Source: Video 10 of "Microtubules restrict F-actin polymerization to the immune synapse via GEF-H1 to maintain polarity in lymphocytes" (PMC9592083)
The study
The authors trap mouse B lymphoma cells (IIA1.6) with antigen-coated oil droplets in a microfluidic chip and film the contact (immune synapse), asking what the actin and microtubule cytoskeletons do in forming and maintaining it.

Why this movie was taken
To follow single cells that meet more than one droplet. Cell-droplet pairs form first, then more droplets are injected. Left panel: DMSO (control). Right panel: nocodazole 5 µM (depolymerizes microtubules) plus para-nitroBlebbistatin 20 µM (inhibits myosin II); drugs were given 1 h before and kept in. Red is F-actin (F-tractin-tdTomato) in the cell; grey to black is fluorescent streptavidin carrying the antigen, F(ab')2 anti-mouse IgG, on the droplets. The colour assignment is inferred from the figure description; the display appears inverted, darker meaning more signal. 3D spinning disk confocal, one image per minute for about 20 min; the printed clock is presumably min:s. The bar is unlabelled; the matching figure uses 5 µm.

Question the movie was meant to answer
How do the cell, its F-actin and the droplets behave over time when a cell contacts two droplets, with and without the drugs?

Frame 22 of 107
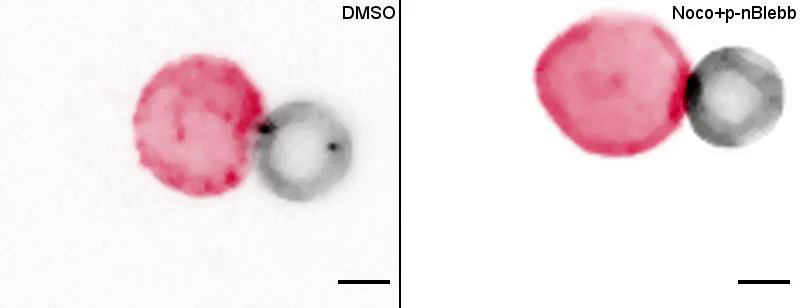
Each panel pairs a B lymphoma cell with one antigen-coated oil droplet, held by B cell receptors that bind the anti-IgG. Antigen can move on a droplet surface, so engaged receptors can gather it into the synapse, where signalling normally drives local actin assembly and the centrosome and organelles polarize toward the contact. In other work, intact microtubules keep GEF-H1 sequestered; depolymerizing them releases it to activate RhoA, which promotes both actin nucleation and myosin II contraction around the cortex. Adding para-nitroBlebbistatin blocks the contraction but should spare the nucleation. The experiment asks whether a cell with one synapse keeps its response focused there when a second droplet arrives.

Both cells have already built a first synapse, and no second droplet is in view. The control cell concentrates F-actin on its droplet-facing side, with scattered cortical patches elsewhere, and antigen is packed into a compact cluster at the contact; a small antigen spot on the droplet's far side lies away from the cell. The drug-treated cell has gathered antigen into a broader patch, so neither microtubules nor myosin II activity seems essential for that. Its F-actin is enriched at the contact but also forms a nearly continuous cortical rim, consistent with less confined polymerization, though one frame cannot prove it.

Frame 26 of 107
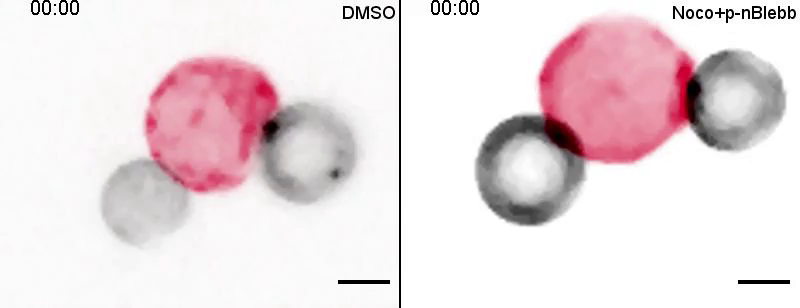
Each cell has now met a second droplet on the side away from its first synapse, so fresh antigen can engage B cell receptors that were outside the original contact. The clock's restart at 00:00 probably marks this encounter.

The control cell keeps its F-actin enrichment and compact antigen cluster at the first droplet. At the new contact it shows at most a thin line of signal, with no clear antigen cluster or actin cap, so any response there is only beginning. This droplet appears as a filled disc rather than a ring, so it is probably imaged off its equator and part of its contact may be missed.

The drug-treated cell also keeps its first synapse, with a dense F-actin band facing the gathered antigen. Its second contact has a dark lens with a core of about 1.5 µm² that is darker than the droplet coat and the overlying cell edge should produce together, so receptors have probably begun gathering antigen there, although overlap adds to the lens around it. The second droplets also differ in overall antigen signal, so their raw darkness cannot be compared as a response. Growth of either new contact relative to the first will be the real test.

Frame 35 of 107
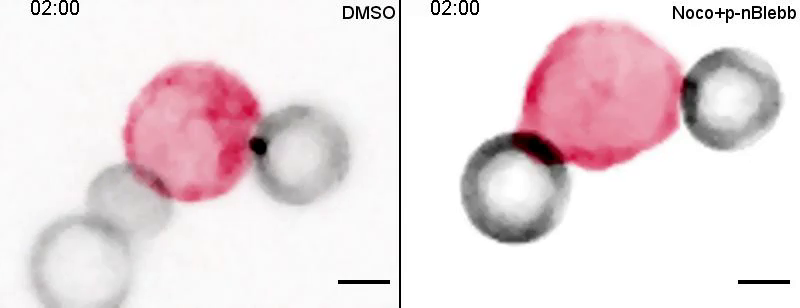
The drug-treated cell loses its F-actin focus at the first synapse while antigen builds up at the new contact. Over two minutes, most of the dense F-actin band at its first droplet disappears, and the gathered antigen there dips and then partly recovers. Meanwhile the dark antigen core at its second contact grows from about 1.5 to 4 µm². That droplet moves about 2 µm away and the cell body draws out after it, with F-actin along the flanking cortex. With myosin II inhibited, actin polymerization and receptor-antigen adhesion may drive this spreading, but a drifting droplet pulling on a soft cell would look similar. Actin may be nucleating wherever receptors engage, or the two contacts may compete for it; one cell cannot tell.

The control cell keeps F-actin patches facing its first droplet, where the antigen cluster becomes darker and more compact. That droplet's far-side spot fades from view, perhaps by joining the cluster or rotating out of plane. Its second contact gains only a modest dark edge, partly overlap. A third droplet touches the second, not the cell.

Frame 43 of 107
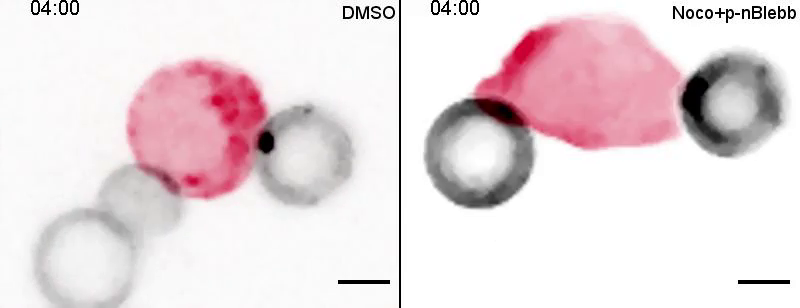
The drug-treated cell now engages both droplets at once, stretching between them instead of rounding up. The droplets move about 2 µm farther apart while the cell stays attached to both, its body narrowing toward the second and its edge cupping the first. With myosin II inhibited, low cortical tension probably makes the cell easy to deform; adhesion and actin polymerization could drive the spreading, but a drifting droplet could also pull on a soft cell. A dense F-actin band builds along the shoulder beside the second contact, not confined to either synapse, and none remains at the first contact. Antigen at the first droplet darkens and widens, but the rest of that droplet darkens as well, so a change of focal plane explains part of it. The second contact's dark core shrinks to about 2 µm², so its earlier growth has not lasted.

The control cell stays round and polarized: F-actin patches consolidate facing the first droplet, beside the compact antigen cluster, and the second contact changes little. A small antigen spot reappears on the first droplet and moves around its surface, making rotation or surface movement likelier than the earlier spot having joined the cluster.

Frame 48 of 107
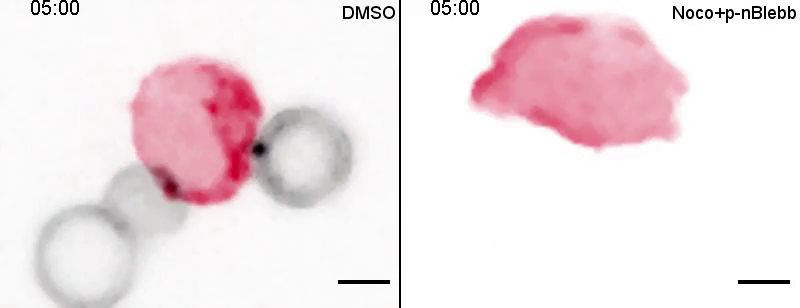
The control cell is now responding at its second contact. A compact dark antigen spot has formed where a diffuse edge lay a minute ago, and overlap alone would not readily produce such a focused core. B cell receptors there are probably gathering antigen into a second cluster. F-actin still favours the first-droplet side, but its patches have merged into a band that reaches around the cortex toward the new contact. The first cluster looks smaller, perhaps through compaction, uptake or rotation out of plane.

The drug-treated cell has probably not released its droplets: the whole antigen signal is missing at once, most likely a dropped channel, and the cell edge still has a hollow where the first droplet sat. The cell remains elongated, while its F-actin shoulder band spreads into thinner stretches along the cortex and at the tip by the second contact, so cortical actin is remodelling without a single stable focus.

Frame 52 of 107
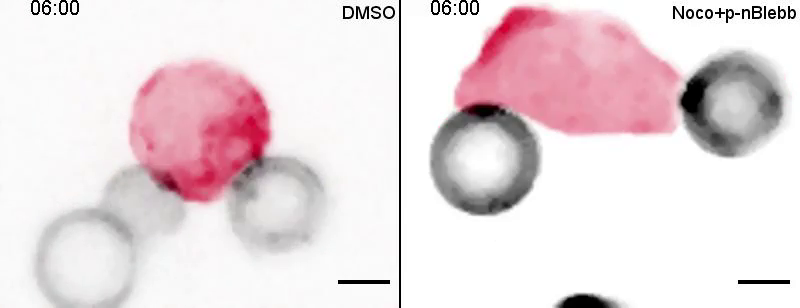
The control cell's two contacts have drawn closer together: in one minute its first droplet moves around the cell toward the second, which stays put. F-actin now fills the cortex facing the gap between them, as a broader, less banded patch. Cortical flow could be carrying receptor-bound antigen and its droplet toward a shared actin-rich pole, though passive rolling or chamber flow could also do this. The first droplet's compact antigen spot is gone, leaving a faint smudge near the cell; rotation out of plane, dispersal or uptake are all possible. The second contact's antigen is also less focused, so that cluster is not yet stable.

In the treated cell, the returning antigen signal supports a dropped channel rather than release. The cell still spans both droplets, with a large cluster at the first and a dark cap at the second. Its densest F-actin, however, lies along the shoulder away from both contacts, so antigen gathering persists without actin concentrated there.

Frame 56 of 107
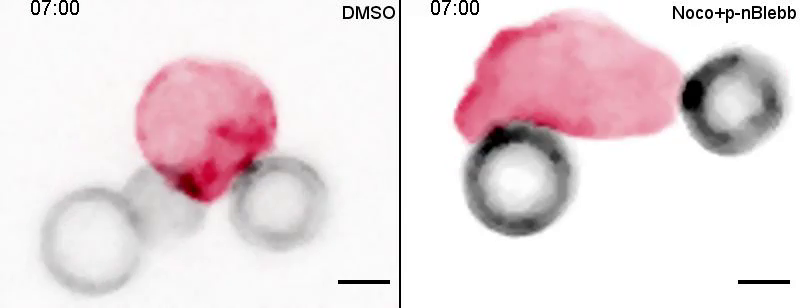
The control cell is concentrating its response into one pole that serves both droplets. Its F-actin condenses from a broad patch into dense strands and foci in the tapered cortex between the contacts, and the second droplet moves about 2 µm toward the first. Antigen gathers more strongly at the second contact, but the first contact still shows only a diffuse dark edge, so its compact cluster has not come back since the droplet moved. Microtubules confining actin assembly, with myosin II moving the cortex, would fit this convergence, but passive rolling remains possible.

The treated cell's droplets also come about 2 µm closer: the second moves about 4 µm inward under the body, and the cell cups it with a lobe on its outer side. The antigen cap breaks into a broader, uneven arc, densest near that lobe, perhaps because the droplet rolled or receptors hold several patches. F-actin thins on the shoulder and thickens along the inner side of this cup, with some left in the lobe. Whether the cell or drift moves the droplet cannot be seen; a single shared actin pole is what this cell lacks.

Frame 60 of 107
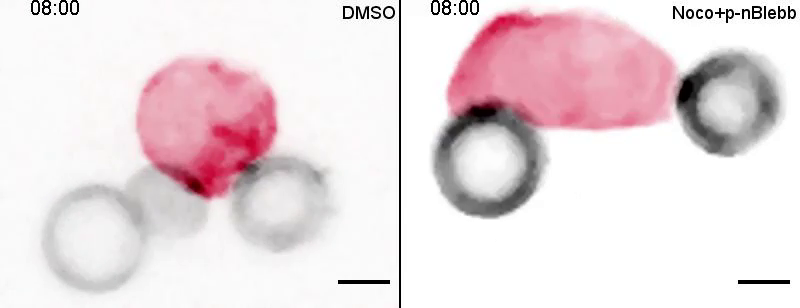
The control cell is holding the shared pole it built, which suggests the convergence is more than a momentary rearrangement. Its droplets barely move, the second contact keeps its antigen spot, and F-actin stays in the cortex between them, with the strands near the first droplet thickening slightly into a broader patch. The first contact still has only a diffuse antigen edge, so the actin pole persists there without a compact antigen cluster in view.

The treated cell fails to hold its arrangement. Its second droplet swings about 3.5 µm back outward, and the lobe cupping it shortens into a smoother edge, so the approach was transient. The second contact's antigen becomes denser where it faces the cell, with a tail on the outer side, and it keeps touching the cell while the droplet moves, as if the droplet pivots on a receptor-bound anchor. F-actin thins along the inner side of the cup and returns to the shoulder cortex, away from the antigen. Probably polymerization is turning over around the cortex without microtubule guidance or myosin II contraction to stabilize one pole, while drift moves the droplet.

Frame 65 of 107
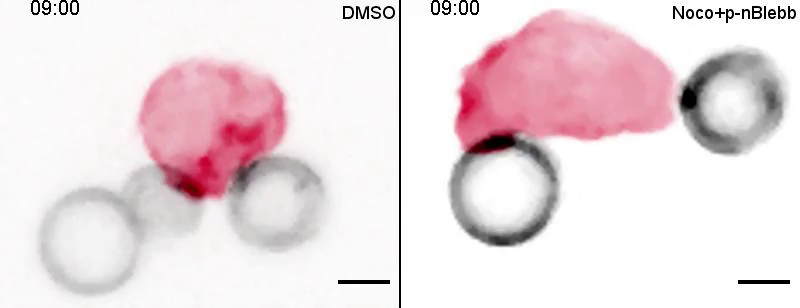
The treated cell is remaking its second synapse rather than losing it. Its droplet moves about 3 µm away from the cell body and slightly inward, and the cell follows with a short protrusion that stays attached. Antigen there gathers into a denser plaque at the protrusion's tip. The trailing arc on the outer side is gone and a fainter one now lies on the inner side, which fits rotation of the droplet better than receptors simply drawing the tail in. F-actin shifts from the upper shoulder to the flank beside this contact and reaches the plaque's outer end; under the dense antigen itself F-actin cannot be read. Polymerization and receptor adhesion probably shape the protrusion, though the moving droplet may also stretch a soft cortex. At the first droplet, antigen narrows to a compact spot with no dense F-actin beside it, so clustering continues at both sites with myosin II inhibited.

The control cell keeps its shared pole: the droplets barely move and antigen stays at the second contact, while the first has only a broad smear. The F-actin patch between them splits into foci, suggesting actin turns over within a stable pole.

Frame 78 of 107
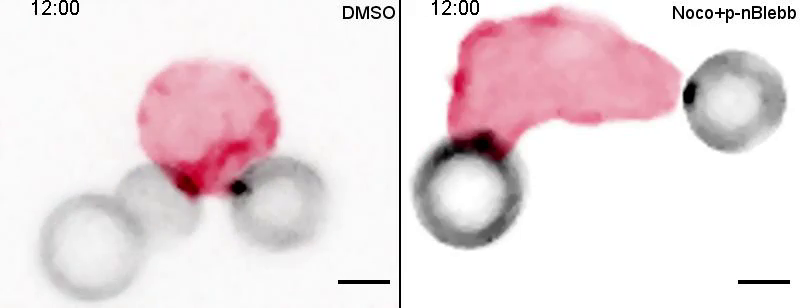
The control cell is rebuilding a compact antigen cluster at its first droplet, four minutes after that droplet moved and the original cluster was lost from view. Diffuse antigen there condenses into a small spot within a minute and darkens over the next two, as expected if B cell receptors are collecting antigen beside the shared actin pole; rotation bringing the old cluster back into plane could explain its appearance but less easily its steady darkening. Antigen at the second contact dips slightly and recovers. The F-actin foci rejoin into strands linking the two sites while the droplets barely move, so filaments reorganize without the pole dispersing.

The treated cell keeps both contacts but is being stretched. From 10:00 its second droplet moves about 3.5 µm outward, and the cell draws into a neck whose underside hollows. The antigen plaque stays with the neck as the droplet shifts, then becomes uneven and bulges cellward; receptor-bound antigen may be under tension or entering the cell, though tilt could mimic this. F-actin jumps from flank to upper shoulder and back, ending spread thinly along both, so its earlier move to the flank was one turn of a wandering focus. Antigen at the first droplet stays compact throughout. Adhesion and clustering therefore persist without a stable actin pole.

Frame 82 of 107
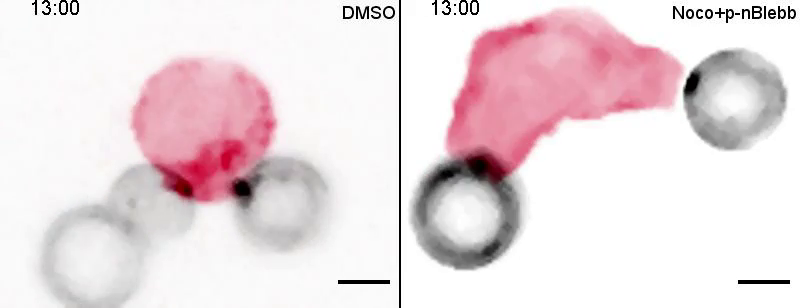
The treated cell is keeping hold of its second droplet through a smaller anchor as the droplet moves about 2 µm farther away. The neck lengthens and its contact narrows. The densest antigen plaque stays at the neck, but the outer part of the antigen band now lies on the droplet beyond the cell edge, separated by a paler gap. That part has probably peeled off the receptors as the contact shrank, though droplet rotation could also expose it. F-actin fades from dense patches on the outer cortex and spreads along the neck's inner flank, without a clear focus at the plaque. Drift pulling on a soft cortex fits this, as does protrusive polymerization. The first contact keeps its compact antigen spot beside a blunter cell end.

The control cell stays round and keeps its shared pole. Its F-actin strands loosen into a patch with foci, while antigen persists at both contacts and the first cluster broadens slightly, so the pole again outlasts the filaments' rearrangement.

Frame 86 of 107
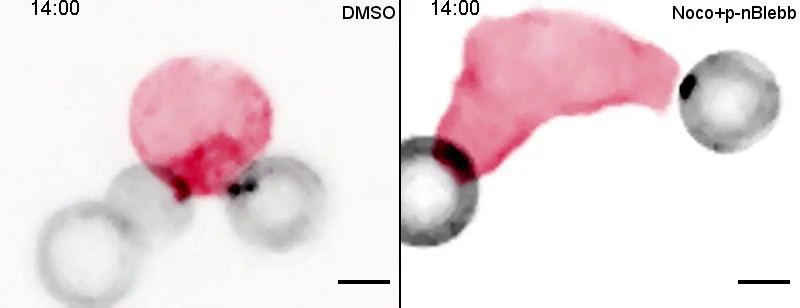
The treated cell is being drawn out farther without losing its second synapse. That droplet moves about 4–5 µm outward in a minute, and the cell stretches after it into a longer, narrower neck. Antigen there now forms a dense plaque across the whole neck tip, and the separate outer patch is no longer visible beside it. The plaque sits farther around the droplet, so the droplet probably rolled, bringing that patch back to the receptors; my earlier reading of peeling as the contact shrank is therefore weaker. F-actin runs mainly along the neck's inner flank and thins elsewhere on the cortex. Receptor-antigen adhesion evidently bears the pull without myosin II contraction, whether drift or protrusion drives it. The first contact keeps its compact spot.

The control cell stays round while F-actin thickens into one broad patch between its droplets. Its first antigen cluster now shows as two adjacent foci, perhaps from splitting or incomplete gathering, and the second persists.

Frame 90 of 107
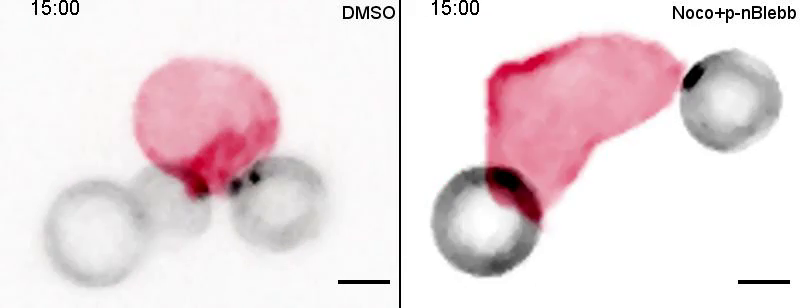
The treated cell recoils from its stretched state: in one minute its second droplet swings about 7 µm inward, the two droplets come about 4.6 µm closer, and the long neck shortens into a broad lobe as the cell body moves toward that droplet. With myosin II inhibited, membrane and cortical elasticity could drive this once the pull eased, though drift could simply have carried the droplet back. As the contact widens over the droplet, the antigen plaque becomes uneven, densest on its outer side with a paler tail along the rest; spreading or droplet rotation could explain that. F-actin leaves the inner flank and gathers at the outer shoulder, again away from the plaque. At the stationary first droplet, the cell end tapers to a narrow tip but keeps its compact antigen spot.

The control cell's second droplet moves about 2 µm toward the first, while F-actin remains between them in a more strand-like patch. The third droplet also shifts, so passive rearrangement may contribute. The first cluster's two foci separate slightly, so they are not merging yet.

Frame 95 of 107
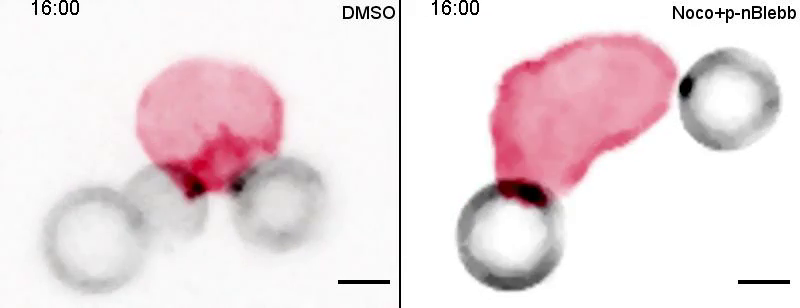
The control cell is now concentrating antigen mainly at its second contact, where the cluster condenses into a clearly darker, more compact spot than at any earlier minute. Its first droplet shows one antigen focus at the cell edge instead of two; the remaining focus is no darker than before, so the outer one more likely rotated or dimmed from view than merged into it. F-actin spreads into a wider, ragged patch still spanning both contacts.

The treated cell relaxes toward a slightly rounder form while still gathering antigen at its second contact. That droplet shifts about 3 µm toward the inner side, the lobe draped over it retracts, and the antigen band shortens from roughly 6–7 to 5 µm. Its densest part now lies on the inner side of the contact; receptors may be drawing the tail in, or the droplet may have rolled with its anchor. The F-actin band on the outer shoulder breaks down into thin cortical stretches and small flank patches, another focus that did not last. At the first droplet, the cell's pointed tip rounds off and the antigen spot becomes smaller, facing the blunt end across little or no visible overlap. That adhesion may be weakening, though the droplet has not left.

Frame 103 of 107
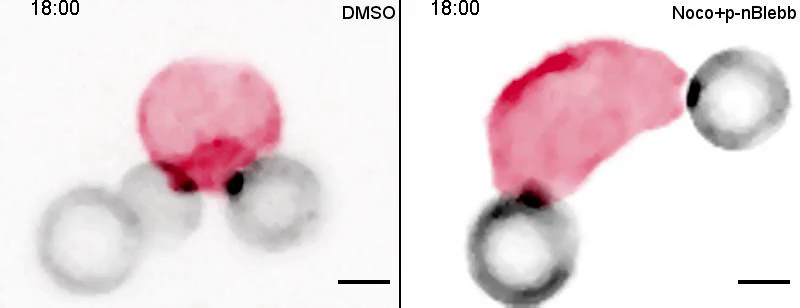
The control cell keeps collecting antigen at its stable shared pole. At the first droplet, the single antigen spot gives way to several dimmer foci, which are replaced a minute later by one larger, darker cluster at the cell edge, as expected if small receptor clusters coalesce. The second contact's cluster is also dense, darkest at 17:00 and slightly paler at 18:00, so both synapses now hold strong antigen clusters. F-actin draws from a ragged patch into a compact dome between them.

The treated cell's second droplet moves about 2 µm away and the antigen band there shortens to a compact plaque, with a blunt peak pointing into the cell; membrane under tension or early uptake could explain it. A separate dark patch lies outside the contact, probably left behind or exposed by rotation. F-actin first lines the outer flank, then condenses into a long shoulder band far from both synapses. At the first droplet, antigen broadens along a now concave cell edge that follows the droplet slightly outward, so that adhesion looks less weakened than I suggested.

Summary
B cell receptors anchor antigen-coated droplets and gather antigen, while the cytoskeleton decides where F-actin assembles. Before the clock starts, each cell has one synapse with clustered antigen and local F-actin; a second droplet arrives around 00:00.

The control cell stays round. It forms an antigen spot at its second contact by 05:00. At 06:00 its first droplet moves about 5 µm around the cell toward the second, and its compact antigen cluster is lost from view. By 07:00–08:00 F-actin concentrates in the cortex between the contacts, and this pole lasts through 18:00 although its filaments keep rearranging. A compact first cluster reappears at 10:00 and darkens by 13:00, the second becomes dense from 16:00, and both are strong at 18:00.

The treated cell also gathers antigen at both contacts, but from 03:00 on it shows almost no dense F-actin at its first droplet; its F-actin wanders among shoulder, flanks and the second contact. Its outline enlarges by about a third as it is drawn into a neck by 14:00, recoils at 15:00, and at 18:00 has a shoulder band far from both synapses. Intact microtubules probably confine actin assembly, with myosin II consolidating one pole; without both, receptor adhesion holds the droplets while a soft cortex deforms.

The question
Partly answered. The control cell brings its droplets from about 16 to 11 µm apart (centre to centre) and keeps one shared F-actin pole between them (frames 52–60, 86, 103). The drug-treated cell keeps both droplets on largely separate sides, about 21 to 30 µm apart, changes shape, and never holds a stable shared F-actin pole (frames 60, 86, 103); its droplet approaches, at frames 56 and 90, were brief or incomplete. In the paper's single-droplet movie, a cell given both drugs also elongates strongly while its droplet stays still, with its dense F-actin away from the contact, whereas the control stays round with F-actin at the contact; so these features need no second droplet or droplet drift. T cells given nocodazole and blebbistatin likewise often send protrusions in several directions [PMC2808253].

The cause of the contrast is not settled. There is one cell per condition, droplet drift and rolling contribute, the second droplets carry different antigen signal, and the control's second droplet is probably imaged off its equator. Both drugs act together, with no nocodazole-only or inhibitor-only cell, and microtubules are not labelled; in T cells blebbistatin partly protects them from nocodazole [PMC2808253]. The movie cannot separate microtubule from myosin II roles.

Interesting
First, the treated cell keeps a dense antigen plaque at its first droplet from 06:00 to 18:00 with no dense F-actin within 3 µm of it. Once formed, clusters may need little local actin, or receptors may simply stay bound. The separation is clear there, its meaning moderately so; at the second contact overlapping signals hide the F-actin. Adding latrunculin after clustering and following receptor and antigen would test it.

Second, the treated cell stretches by 14:00, then its droplet swings about 7 µm inward within a minute and the neck shortens. Passive membrane and cortical elasticity may restore shape without myosin II, but drift could push the droplet back. Confidence is low; pulling droplets with a micropipette and releasing them, with flow tracers, would separate these.

Third, the control cell's first antigen cluster disappears as the droplet moves, a compact one reappears four minutes later, splits into foci around 14:00 and becomes one larger cluster by 18:00. Receptors may gather antigen afresh beside the new actin pole, with small clusters merging and separating; in the paper's single-droplet antigen movie separate foci also become one continuous plaque. Confidence is moderate because droplets rotate; faster 3D imaging with surface landmarks on the droplet would settle it.

